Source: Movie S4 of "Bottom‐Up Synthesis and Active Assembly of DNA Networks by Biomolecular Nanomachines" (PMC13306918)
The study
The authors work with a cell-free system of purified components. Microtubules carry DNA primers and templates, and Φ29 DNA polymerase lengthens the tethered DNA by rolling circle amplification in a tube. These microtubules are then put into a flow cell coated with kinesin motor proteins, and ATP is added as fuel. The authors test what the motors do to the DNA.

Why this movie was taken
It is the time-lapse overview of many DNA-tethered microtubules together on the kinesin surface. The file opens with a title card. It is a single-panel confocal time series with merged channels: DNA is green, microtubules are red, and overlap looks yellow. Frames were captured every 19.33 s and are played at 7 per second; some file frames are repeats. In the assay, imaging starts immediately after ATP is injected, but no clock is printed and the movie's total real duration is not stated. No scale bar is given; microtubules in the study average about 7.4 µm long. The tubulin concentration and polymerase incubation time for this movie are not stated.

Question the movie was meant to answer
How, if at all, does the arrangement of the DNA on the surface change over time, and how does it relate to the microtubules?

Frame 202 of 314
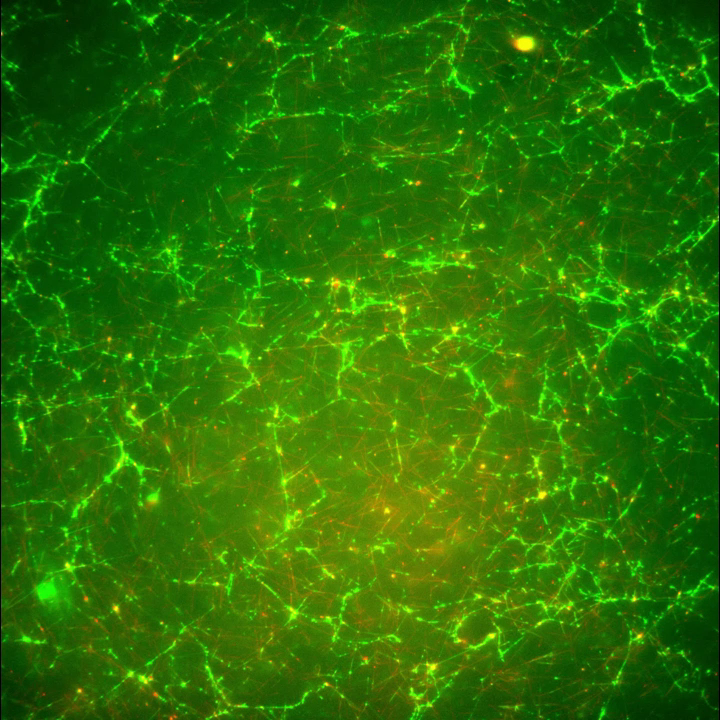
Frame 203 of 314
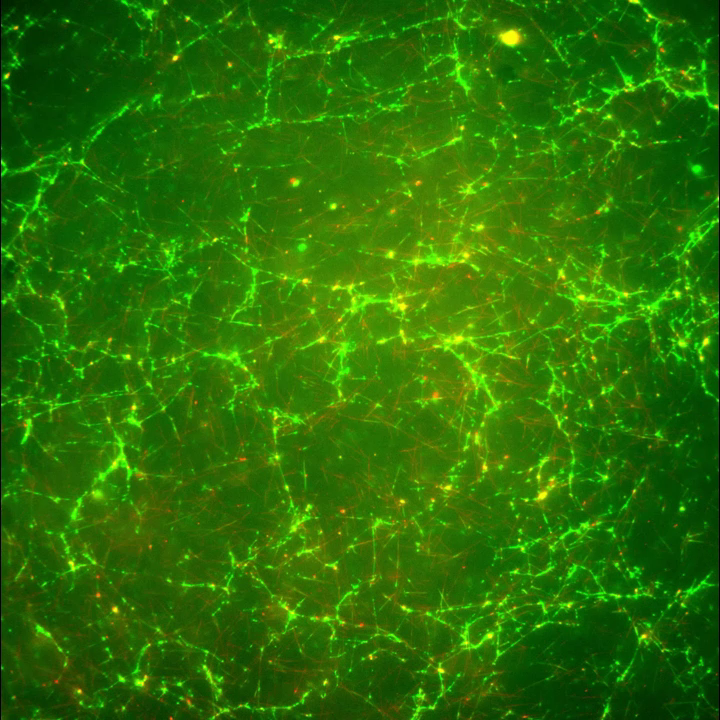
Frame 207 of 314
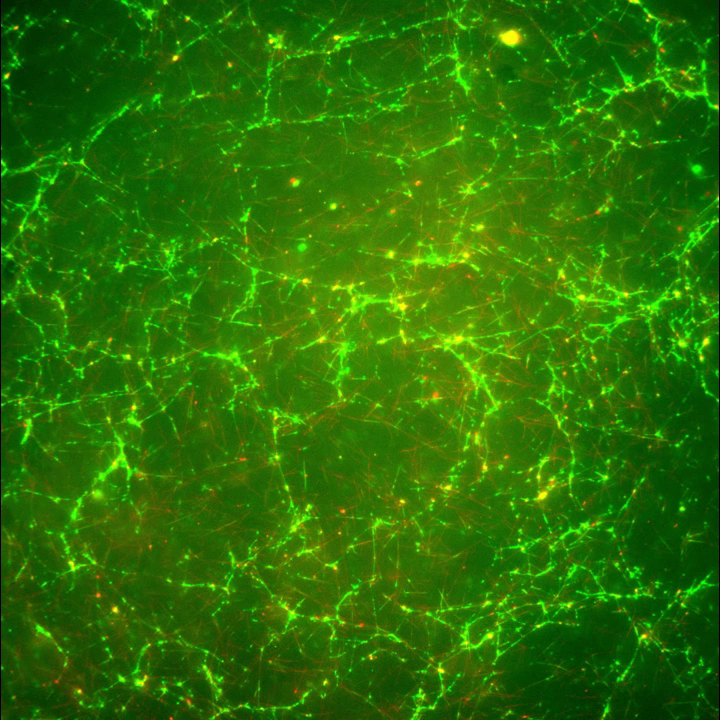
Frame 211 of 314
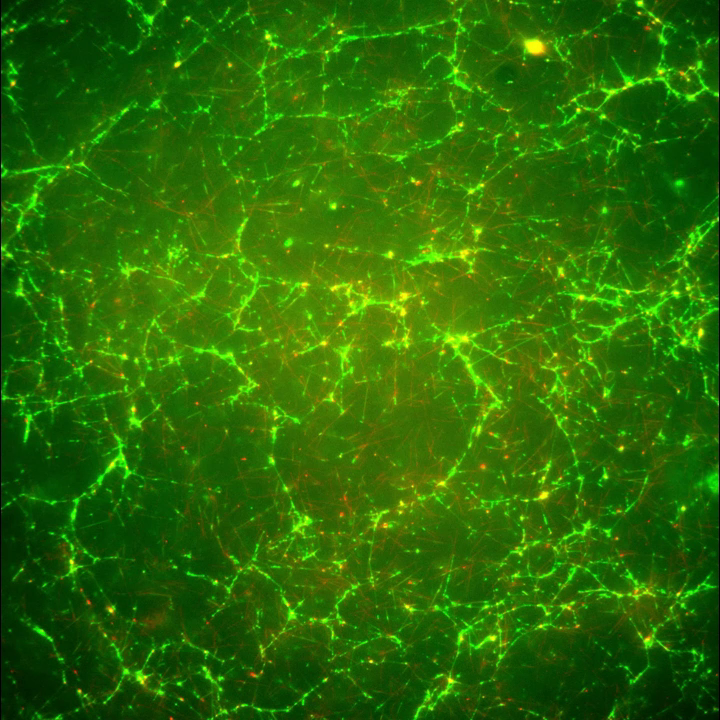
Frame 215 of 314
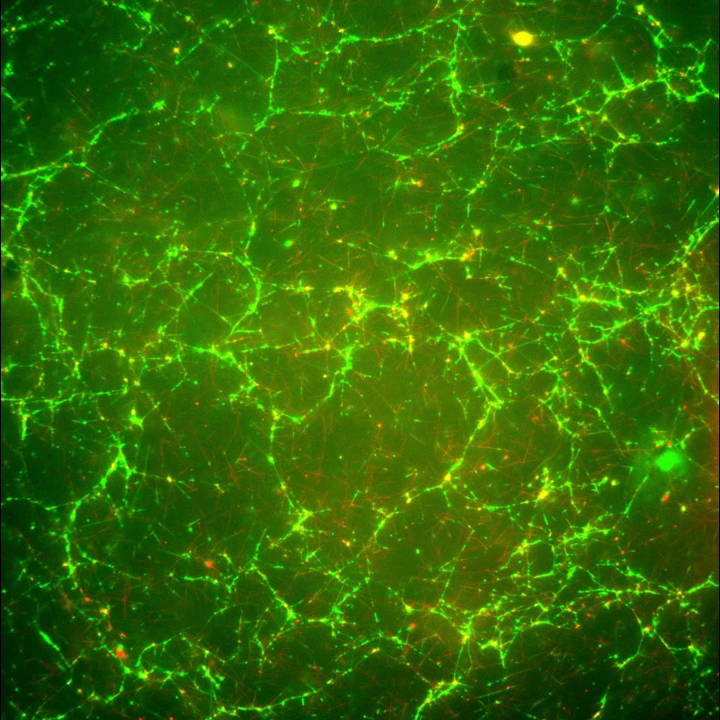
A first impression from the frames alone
Drifting bodies mostly move the same way, suggesting a hidden flow over the motor surface. Seen: DNA-rich clumps (about frames 211-220, 233-250 and 305-314), the blurred microtubule-rich patch (242-250) and the large mixed aggregate (250-260) nearly all shift leftward between captures, at different speeds. The patch takes two nearly equal leftward steps of about 67-70 µm, or about 3.5 µm/s. Known: gliding on randomly oriented kinesin has no common direction, and 3.5 µm/s exceeds typical kinesin speed. Fluid near a wall moves more slowly than fluid further away, so one flow can give several speeds. Inference: residual or evaporative flow probably crosses the chamber. It could deliver DNA, drag clumps into strands and break links, so not all web remodelling need be powered by motors. The web shows no obvious alignment with the flow, so flow is unlikely to set the whole pattern. Clump identity across captures is not certain.

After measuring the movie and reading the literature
Slow one-way flow carries debris over DNA web
In this one recording, large blurred patches floating above the motor-coated glass all drift the same way at up to about 4 µm/s, as in a slow leak of liquid through the chamber, with no sign that the DNA web beneath is moved or aligned by it.

The movie shows DNA on a kinesin surface being pulled into a web. The first reader suggested that liquid above the surface is also moving and may help or break the web.

Limits first. A test of whether flow shapes the web needs a no-ATP or sealed chamber with tracers, and cannot be run here. Small green clumps give only weak evidence (19 left, 7 right, 11 up/down pairings; no bias at a lower threshold), and over all 30 red capture pairs the peak direction is unbiased. The drift is clear only when a distinct large patch is in view.

Then it is consistent. The file has 31 captures, 19.33 s apart. All 5 red patches and the one large aggregate move left while floating, most of the patches at 3.4-4.2 µm/s and the aggregate at 2.2-2.4. All 7 capture pairs with strong correlation go left. A fixed leftward window catches 9 of 30 pairs, its mirror 0 of 30, scrambled pairs 4 of 702. The web itself stays within 0.4 px after the first step.

These patches outrun kinesin (under 1 µm/s), so bulk flow is the best reading. Its cause is untested; evaporation or a level difference is plausible, as the Methods mention no sealing. That speed follows height is inferred from one clump that blurs as it speeds up.

It is not general. Movies S2, S5 and S7 show no shared direction. The same pair test there gives balanced directions, yet recovers a synthetic 3.5 µm/s patch at 3.7-4.0 µm/s, so a similar persistent drift would have been seen. S1 and S6 could not be tested.

I find no sign that flow shapes the web: orientation is barely above error, and no leftward displacement accumulates. A rough drag estimate puts the force on micron-sized clumps far below a motor's. The paper's controls show no network without kinesin or with ATP scavenger, though flow there is unknown. The claim that flow drags clumps into strands or breaks links is unsupported. Delivery of material rests on a single event: the aggregate that came into focus and stopped at c19.

The paper does not report the drift (Figs 1-5). Fig 1B appears to be this field with the aggregate and patch in view, uncommented. Evaporation from open motility cells is already discussed in PMC11445438. This is an ordinary technical feature and a caution: unbound material crosses this field, so total intensity in Movie S4 is not a closed inventory of DNA.

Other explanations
1. Stage drift: excluded, web fixed to 0.4 px or less after the first step. Under 1%.
2. Kinesin carriage: does not fit patches at 3.4-4.2 µm/s; moving bodies in S2, S5, S7 have slow-class medians 0.47-0.58 µm/s, and published kinesin gliding is about 0.87-0.97 µm/s (PMC3108588 abstract). For sharp clumps at 0.3-1.0 µm/s it remains open, about 20%.
3. False linking at 19 s sampling: unlikely for patches (P2 peak correlation 1.02 and 1.06; scrambled pairs 4 of 702); real for small green clumps.
4. Thermal or active-fluid convection: only one direction seen in a 200 µm field, but a larger cell cannot be ruled out. About 8%.
5. Flow builds the web: paper Fig 3B shows no network without kinesin or with ATP scavenger, though flow in those cells is unknown; no alignment or downstream shift here. About 3%.

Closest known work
PMC11445438 (opened, passages): nearest. Same: open, unsealed motility-assay cells lose liquid by evaporation at their openings, sealing helps, filaments can float in solution. Differs: actin-myosin, concern is ionic strength and pH, and the passages read give no drift direction or speed. Left as new: only a measured common drift over a DNA-microtubule web in one movie.
PMC13306918 (source, opened): bulk-to-surface DNA addition, no flow.
PMC9682619 (abstract only): evaporation-driven flow carrying suspended matter in sessile droplets; different geometry.
PMC3108588 (abstract only): kinesin gliding speeds.
Searches returned no paper measuring such drift in this kind of assay; the search covers titles and abstracts only.

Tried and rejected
Fine-scale green cross-correlation in S4: no usable peak. First batch for other movies returned nothing, redone. Cross-correlation in S5/S7/S6: short-lag peaks at the minimum radius, directions inconsistent, replaced by tracking (34) and the per-pair test with synthetic control (41). Body tracking: 3 fast S7 tracks all went up (R 0.83, p about 0.13), too few to call. S2 red pairs at 0.4 or more: 1 left, 3 right, n=4; S5 red at 0.5 or more: 4 left, 1 right, n=5, at 18 µm/s median, which looks like chance peaks. Automatic green linking in S4 failed at low thresholds (38). Fits of faint or edge-cut bodies (B1 c13, B2 c13, P0 c6, P4 c29) are unreliable (13). The body tracker was not run on S4 (19 s is too coarse) and had no synthetic control; the per-pair test had one.

